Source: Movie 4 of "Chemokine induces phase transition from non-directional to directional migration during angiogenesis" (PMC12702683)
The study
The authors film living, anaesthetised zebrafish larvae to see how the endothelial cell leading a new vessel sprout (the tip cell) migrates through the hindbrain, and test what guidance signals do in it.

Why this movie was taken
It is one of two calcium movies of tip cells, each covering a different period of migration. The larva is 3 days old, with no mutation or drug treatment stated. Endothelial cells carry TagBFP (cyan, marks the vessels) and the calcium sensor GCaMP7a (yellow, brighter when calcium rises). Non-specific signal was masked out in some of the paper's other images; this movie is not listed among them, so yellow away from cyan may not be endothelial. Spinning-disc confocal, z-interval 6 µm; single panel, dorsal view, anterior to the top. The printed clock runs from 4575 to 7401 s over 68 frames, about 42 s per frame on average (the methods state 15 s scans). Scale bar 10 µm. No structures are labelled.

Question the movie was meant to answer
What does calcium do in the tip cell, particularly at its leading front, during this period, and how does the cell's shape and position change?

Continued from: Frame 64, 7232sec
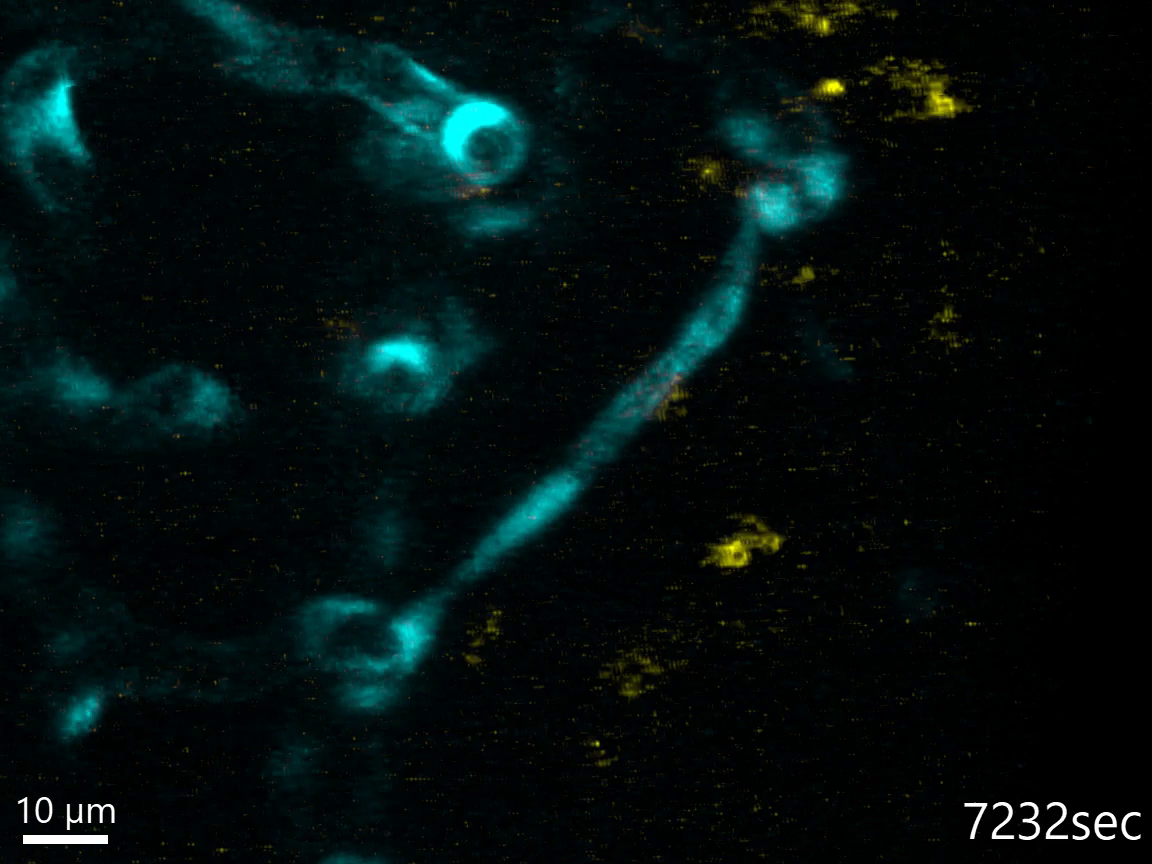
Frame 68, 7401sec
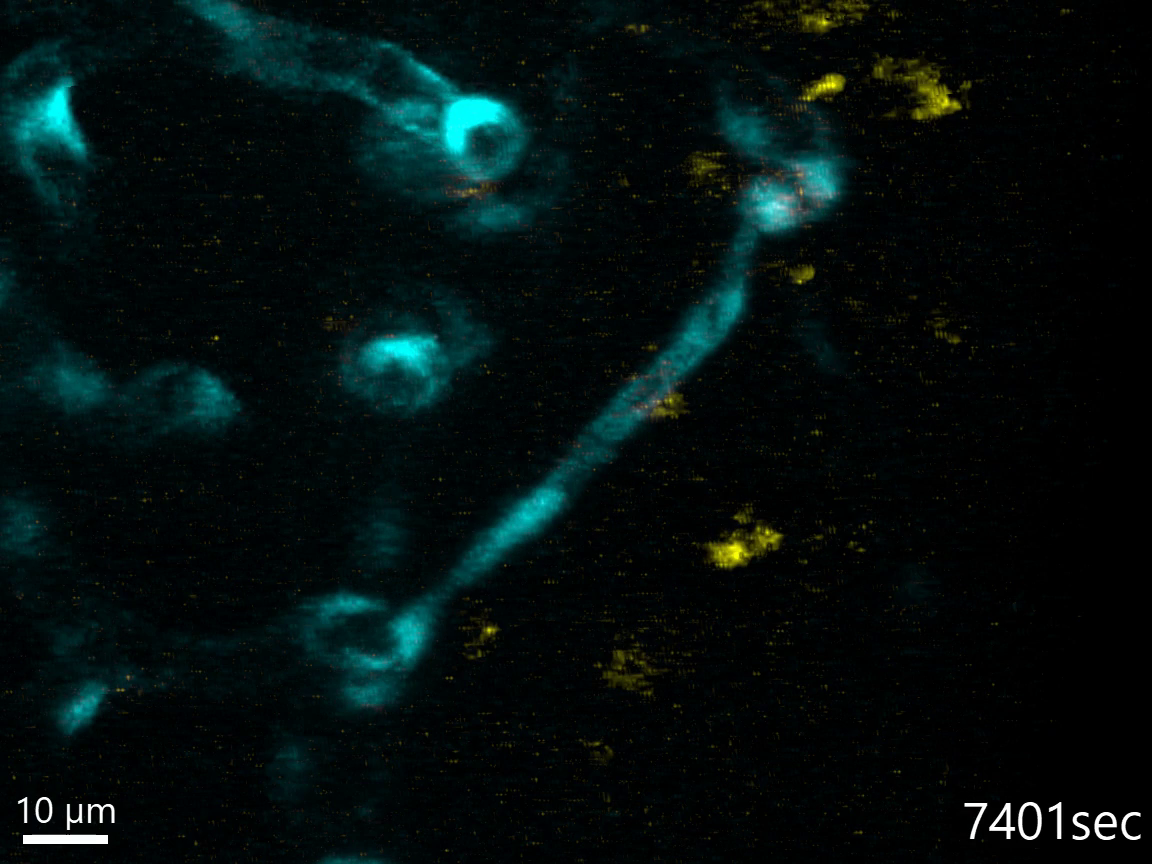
The endothelium at the lobed end closes the movie with another calcium rise, again confined to that end. GCaMP7a is low through 7317 s, rises modestly across the TagBFP-labelled base at 7359 s, and is still raised at 7401 s, when signal also reaches the adjoining lobe. Calcium may be clearing more slowly or a second release may have followed; the movie stops before recovery. Coming over 5 min after the 7021 s flare, it fits an irregular local trigger that can be repeatedly reactivated.

The dense body's lobe-facing edge shifts about 2 µm further toward the ring-shaped vessel, mostly after 7317 s. That overlaps this calcium rise, but most earlier shifts had no such partner, so a causal link is unsupported. The lobed end stays anchored as a base, and the contact persists without a calcium rise. Overall, the tip cell attaches its thin front to the ring-shaped vessel and then draws its dense body toward that attachment, probably under internal tension or motor pulling, while repeated calcium firing is confined to the other end of the sprout.

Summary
A hindbrain sprout links vessels by extending a tip cell, making contact and moving cell contents toward it. At 4575 s the thin front ends a few micrometres short of a ring-shaped vessel, probably a central artery. A fine spur appears in the gap from about 4870-4954 s, a thread bridges it by 5081 s, and the junction thickens steeply until about 5840 s and then more slowly to 7401 s. The dense segment, probably the nucleus-containing body, moves about 11 µm toward that vessel in steps, starting around first contact, at about 14 µm/h overall. The lobed end stays fixed and is probably the base, on the primordial hindbrain channel side.

GCaMP7a reports brief, irregular calcium rises at that lobed end: strong or moderate at 4617, 4701, 4828, 4997, 5165, 6009, 6768, 6895 and 7021 s, weaker at 5081, 5334-5376, 6262 and 7359-7401 s, and in the adjoining lobe alone at 4912 and 5672 s. They are frequent until about 5165 s, sparse for the next 25 min, then return. None spreads clearly into the shaft.

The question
Calcium at the leading front is nearly silent in this period. The thin process shows one faint rise, at 4954 s just before contact, and the junction one dim spot at 6979 s. In the study's earlier recording of what appears to be the same sprout (0-1774 s, about 26 s per frame), the same process flared conspicuously at least three times, at 1539, 1696 and 1722 s, with weaker rises near 678, 1122-1148 and 1278 s. Front signalling therefore seems to subside as the cell homes in on and joins its target, although about 42 s sampling would miss many brief rises and display scaling may differ between the recordings. The repeated flares seen here are at the base, not the front.

Shape and position are clear: comparing 4575, 5081, 5714 and 7401 s shows the front attaching, its junction thickening and the dense body following. Body steps occur with and without flares, so no link between calcium and movement is established.

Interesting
1. The contacted vessel remodels toward the sprout. Its far wall moves about 3 µm nearer the lobed end, mainly after contact, while the knob beside it follows the general anterior drift. The sprout may pull on the wall, or the vessel may reshape around the junction. Confidence is low to moderate, because depth drift could change the vessel's section. Severing the sprout by laser and measuring recoil would test tension.

2. The lobed end may belong to a following cell. In the earlier recording a rise at 1539 s fills the thin process and shaft together, whereas flares at the lobed end stop at the neck, as they do here; in trunk sprouts spikes fill a whole cell, and stalk cells oscillate too (PMC4720519). Confidence is moderate. Mosaic GCaMP with a junction marker would test this, and VEGF receptor inhibition or stopped flow would probe the trigger.

3. The dense body starts moving at about first contact, so attachment may guide nuclear movement. Confidence in the displacement is fairly high, but low in its cause, since in another sprout of the study the labelled nucleus already advances along the process before contact. A nuclear marker, with local actomyosin or microtubule disruption and ablation of the contact, would distinguish nuclear pulling from passive cytoplasmic flow.

